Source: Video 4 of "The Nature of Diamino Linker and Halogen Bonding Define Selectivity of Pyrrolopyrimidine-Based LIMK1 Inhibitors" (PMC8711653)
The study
The authors synthesise pyrrolopyrimidine-based compounds, measure their activity against the kinases LIMK1 and LIMK2, which phosphorylate the actin regulator cofilin, and test some of them (compounds 1 and 22-26) on cultured cells.

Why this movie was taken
It belongs to a set of scratch assays. C6 cells are grown to confluence in a 24-well plate, a strip is scratched through the middle of the well, and the cells are washed, treated and moved directly to a stage-top incubator (37°C, 5% CO2). Single panel, phase contrast, 10x objective, no fluorescent marker. The methods give one image every 10 min for 24 h; no clock or scale bar is visible in the frames supplied. The file has no descriptive caption or label, so it is not known whether this well was untreated or received one of the compounds. The cell-free strip runs vertically through the field, with cells on both sides.

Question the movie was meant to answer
How do the cells bordering the scratch, and the scratched area itself, behave over time under the condition filmed?

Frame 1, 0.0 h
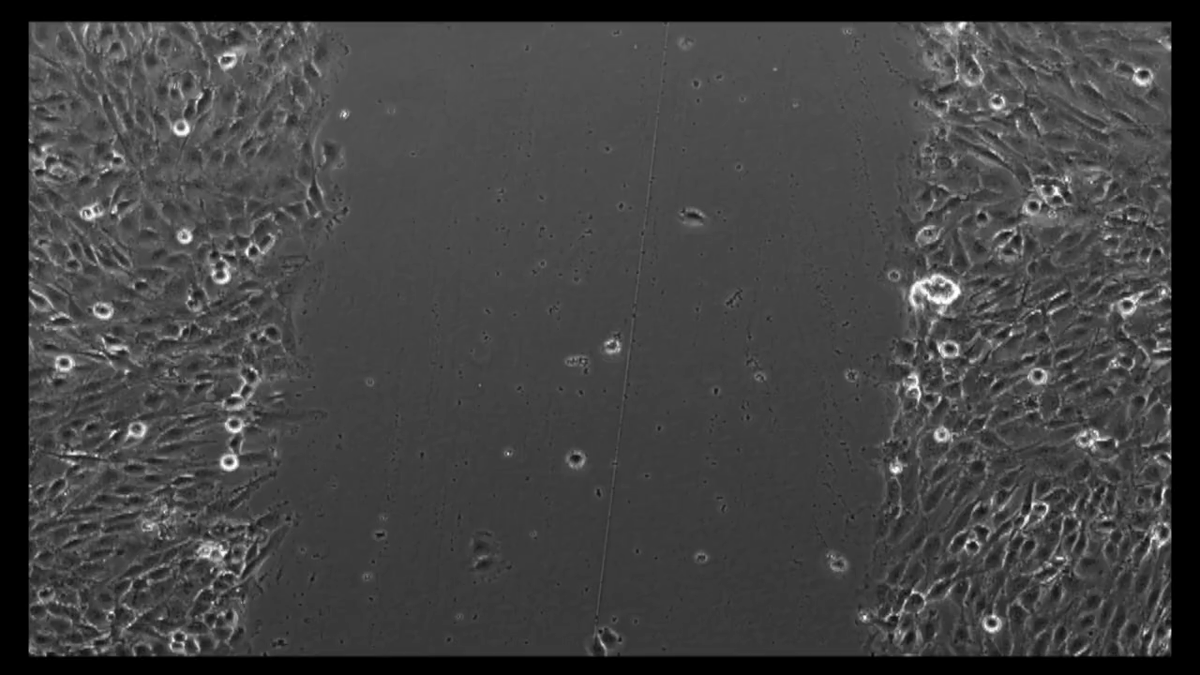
C6 cells, a rat glioma line, have been grown into a confluent layer and then stripped from the middle of the well, so the cells on either side suddenly have a free edge. Glioma cells adhere to one another only loosely, so they usually enter such a space as elongated, fairly independent cells rather than as a tight epithelial sheet. To do so, a cell pushes out a lamellipodium by assembling actin, grips the substrate and retracts its rear. Cofilin severs old filaments and recycles actin for this cycle; LIMK1 and LIMK2 switch cofilin off by phosphorylating it. Blocking LIMK should therefore disturb actin turnover and could slow or misdirect migration, though whether this well received a compound is unknown.

At the start, the cells have not colonised the gap: it holds only scattered remnants and a few isolated round bodies. Both borders are ragged, and most border cells show no broad lamellipodia yet. Behind them the cells are packed, spindle-shaped to polygonal, and locally aligned. The scattered round, phase-bright cells are probably in mitosis or poorly attached, which one frame cannot separate. The refractile clump on one border is probably cells peeled up by the scratch. Later closure could combine migration with proliferation.

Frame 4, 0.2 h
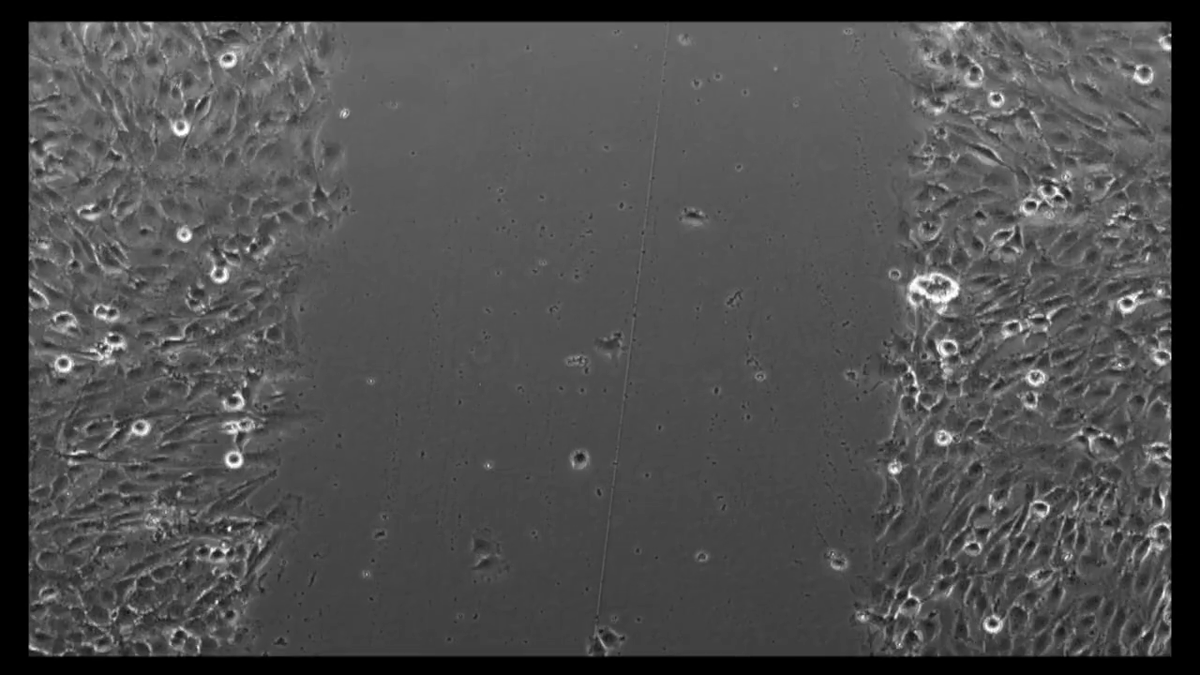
The layer is remodelling by division and re-attachment before any migration into the gap is evident: neither border has measurably advanced. In the left-hand layer, at least two single round cells now appear as close pairs, which fits cytokinesis and supports mitosis for some of the rounded cells noted earlier. A few neighbouring pairs have lost their bright rims and flattened, probably daughters re-spreading, while several cells in the right-hand layer have newly rounded up, as cells do when they release adhesions and stiffen their actin cortex on entering mitosis. Stress from scratching could also round some of them.

Inside the gap, one refractile body near the centre has become dark and irregular, probably a surviving cell that has attached and is spreading; another nearby stays round. Some border cells are also flattening, so adhesion and actin assembly are working locally. The refractile clump persists. This is too early to judge any effect of LIMK inhibition.

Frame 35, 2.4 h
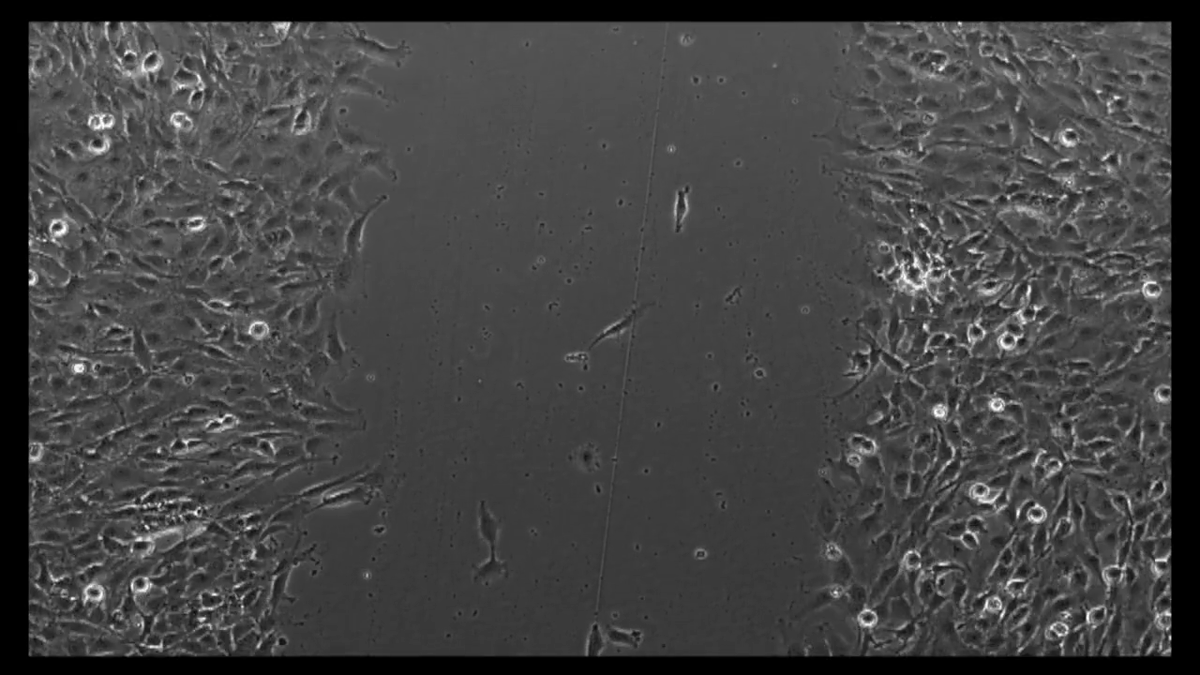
The border cells have switched from re-attaching to migrating, and both edges now advance into the gap, narrowing it by about a sixth. The advance starts early: the gap is already about 4% narrower by 0.7 h, and from then on it loses roughly 7% of its starting width each hour. The cells move as a loose front: individuals elongate and reach out, some ending in fan-shaped lamellipodia, while followers keep the layer behind them largely continuous. Losing neighbours on one side probably frees Rac-driven actin assembly there, biasing movement outward.

Isolated survivors in the gap polarise too, becoming spindles or fan-tipped cells, so elongation needs no contact with the layer. The cell that had stayed round has flattened.

The refractile clump loosens after about 1.2 h into separate cells, some apparently re-spreading, which supports peeled-up but living cells. Division continues: a round cell at the right border becomes a pair by 2.0 h, and the pair starts flattening by 2.4 h. Proliferation may add cells, but the early advance looks mainly migratory. Actin turnover clearly supports protrusion here, though without a control this cannot reveal whether LIMK is inhibited.

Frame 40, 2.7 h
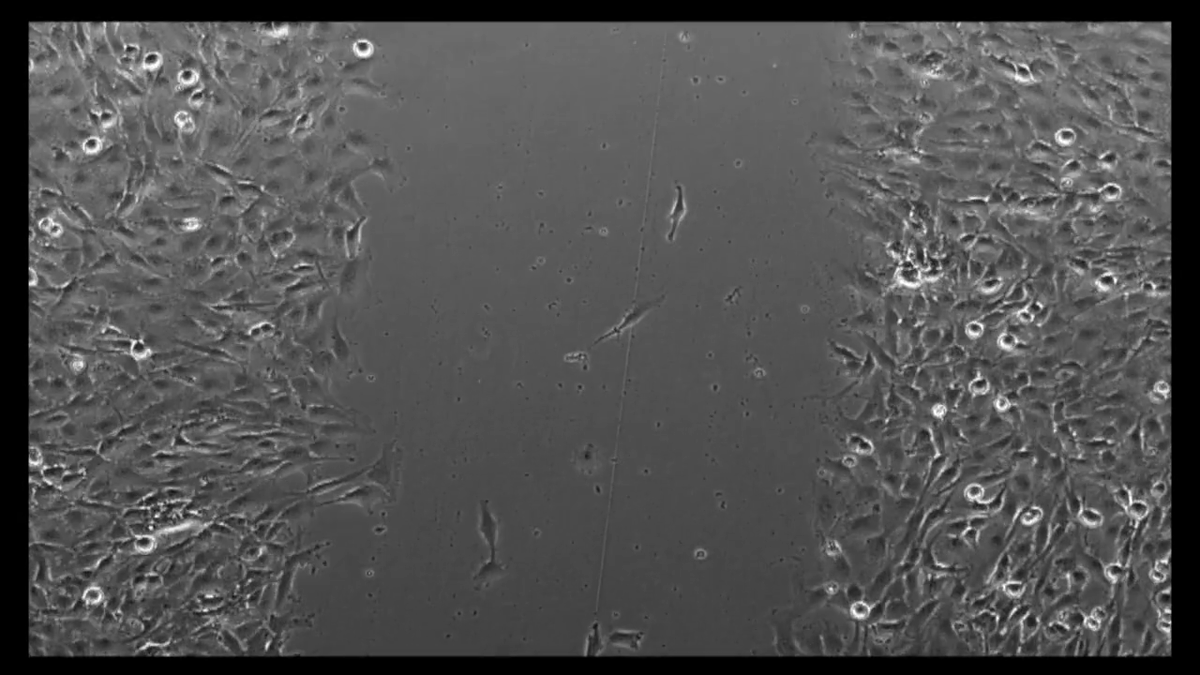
The borders keep advancing at about their earlier pace, even though individual cells protrude, retract or pause out of step: twenty minutes costs the gap only about 2% of its starting width. On the lower left border, a leading cell spreads a broad, fan-shaped lamellipodium, probably by branched actin assembly gripping new substrate. Farther up, a slender edge cell shortens, losing its outward reach. Near the top, a cell that had been stretched into the gap is replaced by a round, bright one from about 2.5 h. It has probably dismantled its adhesions for mitosis, although stress rounding is possible, so division may temporarily remove leaders.

Behind the edges, proliferation continues: a round cell in the lower left layer forms a pair by 2.5 h and then flattens, while in the right layer one round cell elongates, as in late division, and several others newly round up. Isolated gap cells remain spindle-shaped and shift only slightly. The refractile clump still holds together, so its loosening is incomplete.

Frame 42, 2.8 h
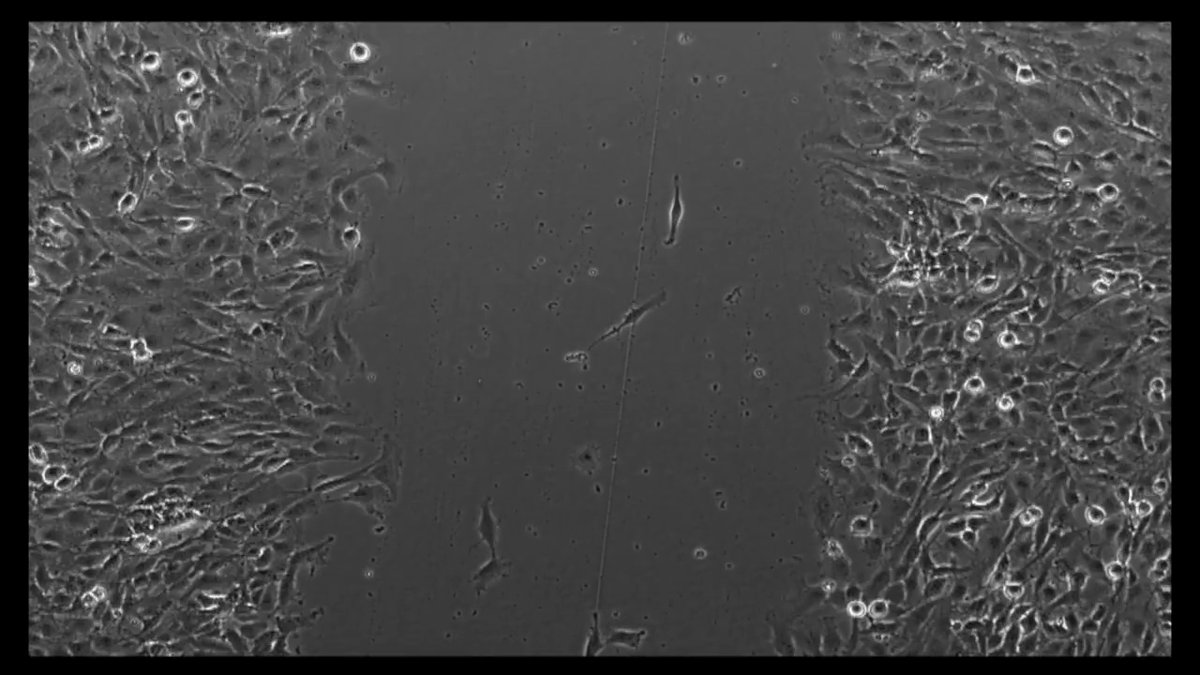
Dividing and rounding cells account for most of the change in this ten-minute step, which is too short to judge how fast the fronts move. At the lower right border, a long-standing round cell is joined by a second round cell of the same full size. This is not a division: the neighbour was a flat, dark cell touching it a moment earlier and has rounded up, probably for its own mitosis. Deeper in the right layer, at least two rounded cells do resolve into close pairs, indicating that cytokinesis is proceeding. Other cells round up beside them, while some previously bright cells darken and flatten, probably as daughters or recovering cells re-attach.

On the left border, the slender edge cell that was shortening has become compact and bright-rimmed, so its retraction now looks like preparation for mitosis more than a migratory pause, though detachment remains possible. In HeLa cells, the ROCK-LIMK1 pathway keeps cofilin phosphorylated in early mitosis (PMC10570125); these pairs show that division can finish here, not how active LIMK is.

The refractile clump dims and spreads, probably through renewed adhesion. In the gap, the upper isolated cell stretches into a longer, thinner spindle without travelling far.

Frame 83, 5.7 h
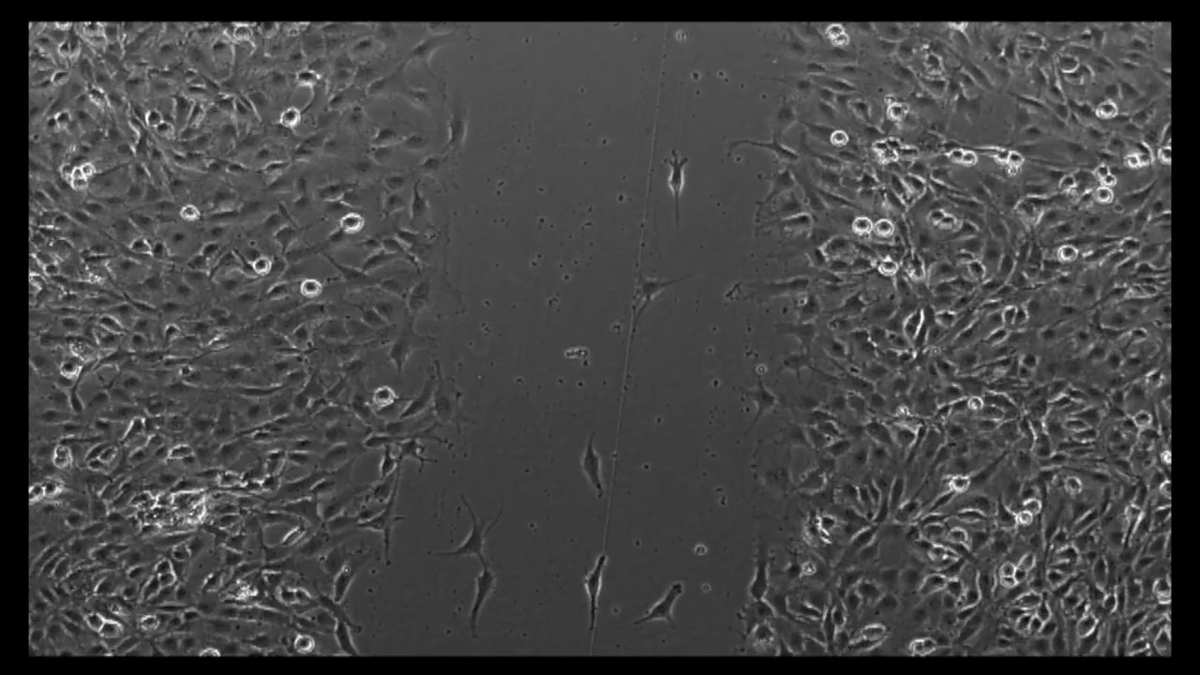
Both borders keep up a steady advance, taking the gap down by a further quarter to a third, to a little under 60% of its starting width. The cells behind each edge follow, so the layers extend as loose, nearly continuous fronts. Isolated gap cells travel little in the same time: they branch, lengthen or shorten, and a flat, dim cell near the lower centre becomes a distinct spindle by 4.3 h. They can protrude but lack a sustained direction, which the border cells probably get from crowding and contact behind them.

Division takes leaders out of the left edge and returns them. The cell near the top that rounded at 2.5 h while stretched into the gap is a pair by 3.0 h, and its daughters are flat within about half an hour more, so its rounding was mitotic. The slender edge cell that was compact at 2.8 h becomes two bodies by 3.3 h and two separate, re-spreading cells by 4.0 h, so it also divided. A third left-border cell is round by 3.3 h, a pair by 3.9 h and flattening by 4.7 h. A right-layer cell rounds and splits on similar timing but re-spreads more slowly.

The right-border refractile clump largely disperses by 4.3 h, consistent with re-attachment. Migration and cytokinesis both proceed, but without a control LIMK status remains unknown.

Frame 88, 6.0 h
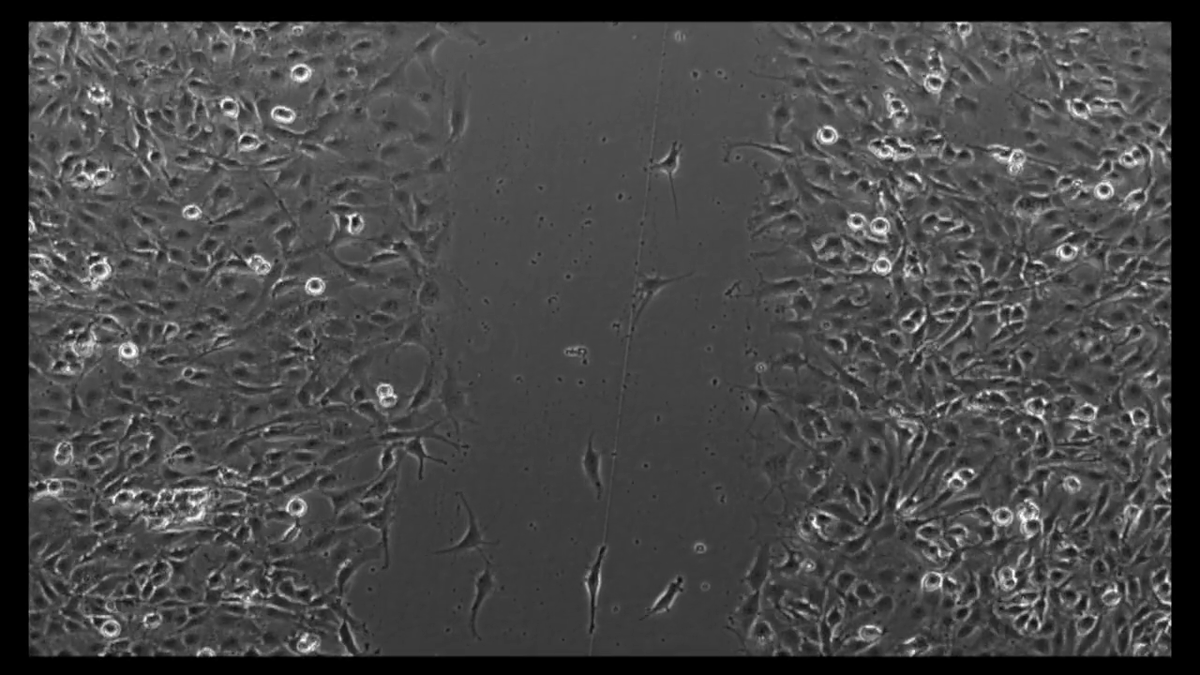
Division and migration run side by side: over twenty minutes the gap loses about 2% of its starting width, close to its usual pace, while several cells divide in the left layer. One round cell there lengthens by 5.8 h, as in anaphase. By 6.0 h it has become two adjacent cells whose bright rims are already fading, so cytokinesis and the start of re-spreading fit within about 20 min. Two other round cells, one at the left border, resolve into close pairs by 6.0 h, while another higher in the layer is just becoming oval. The actomyosin ring evidently still works here, whatever the state of LIMK. The separation axes differ, one across the border and another along it, so these divisions show no shared bias toward the gap. Several flat cells newly round up, probably to enter mitosis.

In the gap, the upper isolated cell broadens its leading end sideways while keeping a thin tail, probably reorienting protrusion before its rear releases. The branched survivor near the lower left border loses an arm and becomes crescent-shaped. Both remodel their shape with little net travel.

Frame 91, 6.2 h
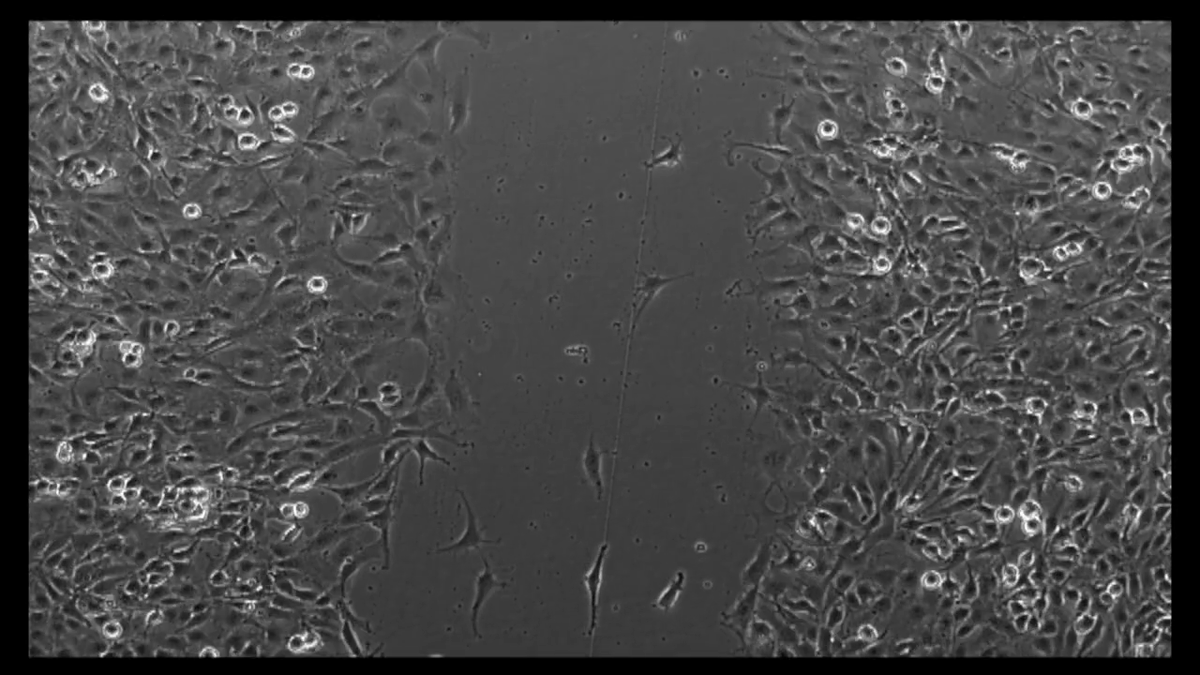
Several rounded cells finish dividing; this is a single ten-minute step, too short to measure the fronts' advance. The oval cell high in the left layer becomes two daughters, confirming it was probably in anaphase, and at least two other single round cells in that layer become close pairs. One in the right layer does the same. Another round cell in the left layer gives way to a cluster of three, made of two small, equal bodies and a third the size of an undivided round cell. This fits an ordinary two-way division beside a neighbour that has just rounded up, rather than a multipolar one. Near the left border, an earlier pair opens into two flattened, elongated cells, so these daughters are re-adhering, while other cells stay round and a few newly round up on the right.

In the gap, the upper isolated cell loses its long thin tail and becomes compact, supporting the earlier idea that its rear would release after its front reoriented. Actomyosin contraction and adhesion loss probably drive this. The spindle at the lower right of the gap also shortens, again with little net travel.

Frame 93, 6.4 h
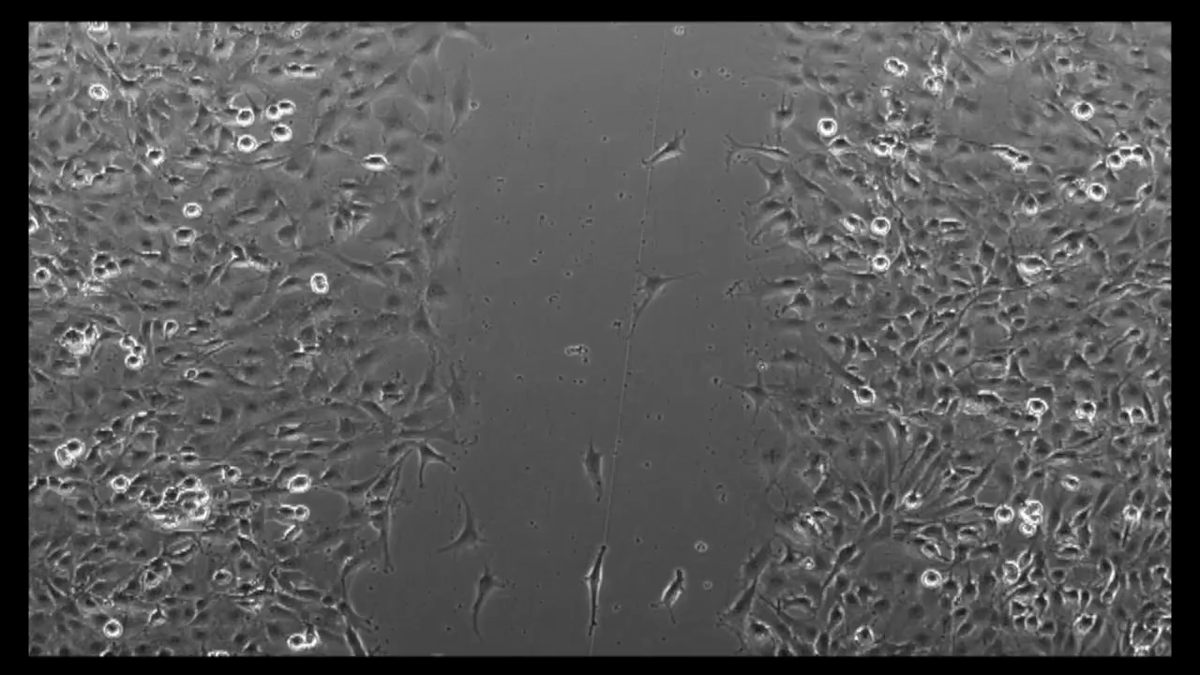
Cells keep passing through division while the fronts creep on: several daughters re-attach as new cells round up, and the gap narrows by the 1-2% usual for ten minutes. At the left border, a bright pair flattens into the layer, and another pair high in the left layer dims as it spreads, so these daughters regain adhesion soon after cytokinesis. One pair in the right layer does the same. Meanwhile a long-standing round cell in the left layer becomes oval, probably entering anaphase, and several flat or elongated cells there and at least one near the right border become bright and round, probably for mitosis. The three-body cluster opens into a short chain in which the two small bodies draw away from the large one, as daughters would from an undivided neighbour.

At the upper right border, a slender cell broadens its tip toward the gap, probably through local branched actin assembly. The compact upper gap cell lengthens slightly again, so its contraction has not become sustained travel.

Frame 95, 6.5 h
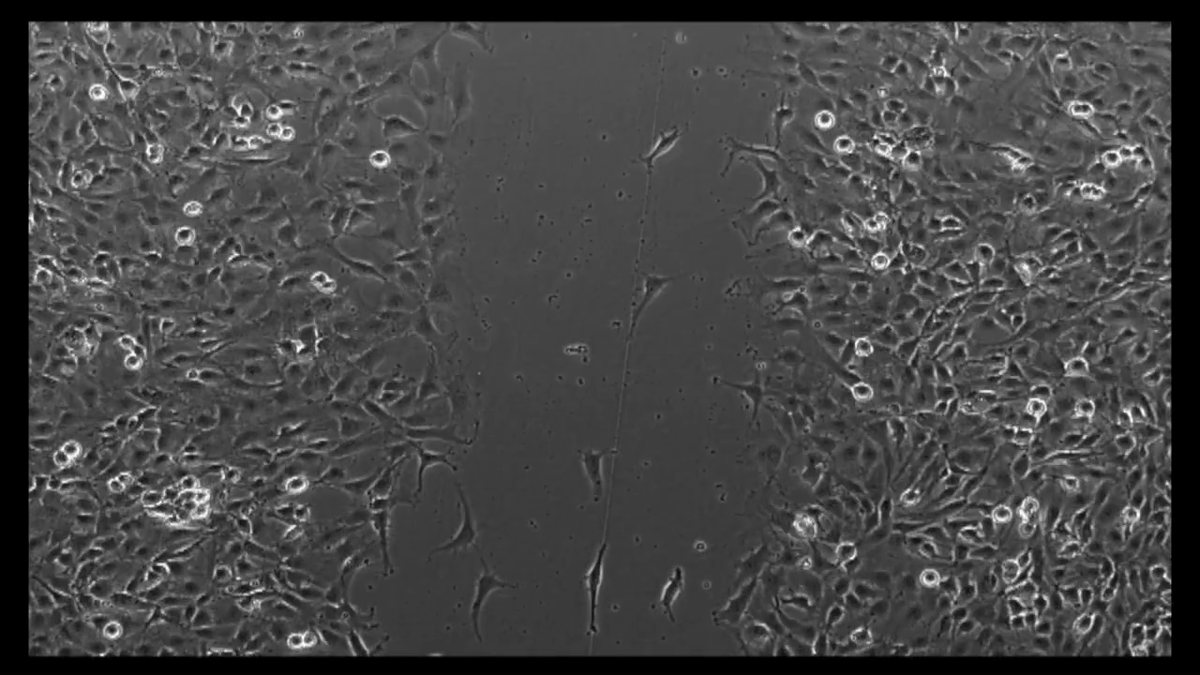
Cytokinesis continues on both sides while the gap keeps narrowing at its usual pace, about 1-2% of its starting width in ten minutes. The left-layer cell that had become oval by 6.4 h is now two bodies, confirming that it was probably in anaphase. Higher in that layer, two round cells in the bright group become close pairs, and a neighbour loses its bright rim, probably as it re-spreads. In the right layer, one round cell becomes two-lobed and another a tight pair, so cleavage is active on both sides. A bright, tapered cell near the left border completes its rounding, and several right-layer cells newly round up, including one at the edge, probably for mitosis. Sharper cell outlines throughout the field follow a brief brightening of the illumination, not changed adhesion.

In the gap, the middle cell withdraws its long sideward arm, while the lower central spindle becomes blunt and broad at one end. Protrusions are therefore being built and dismantled within minutes, presumably by rapid actin turnover, but neither cell travels far.

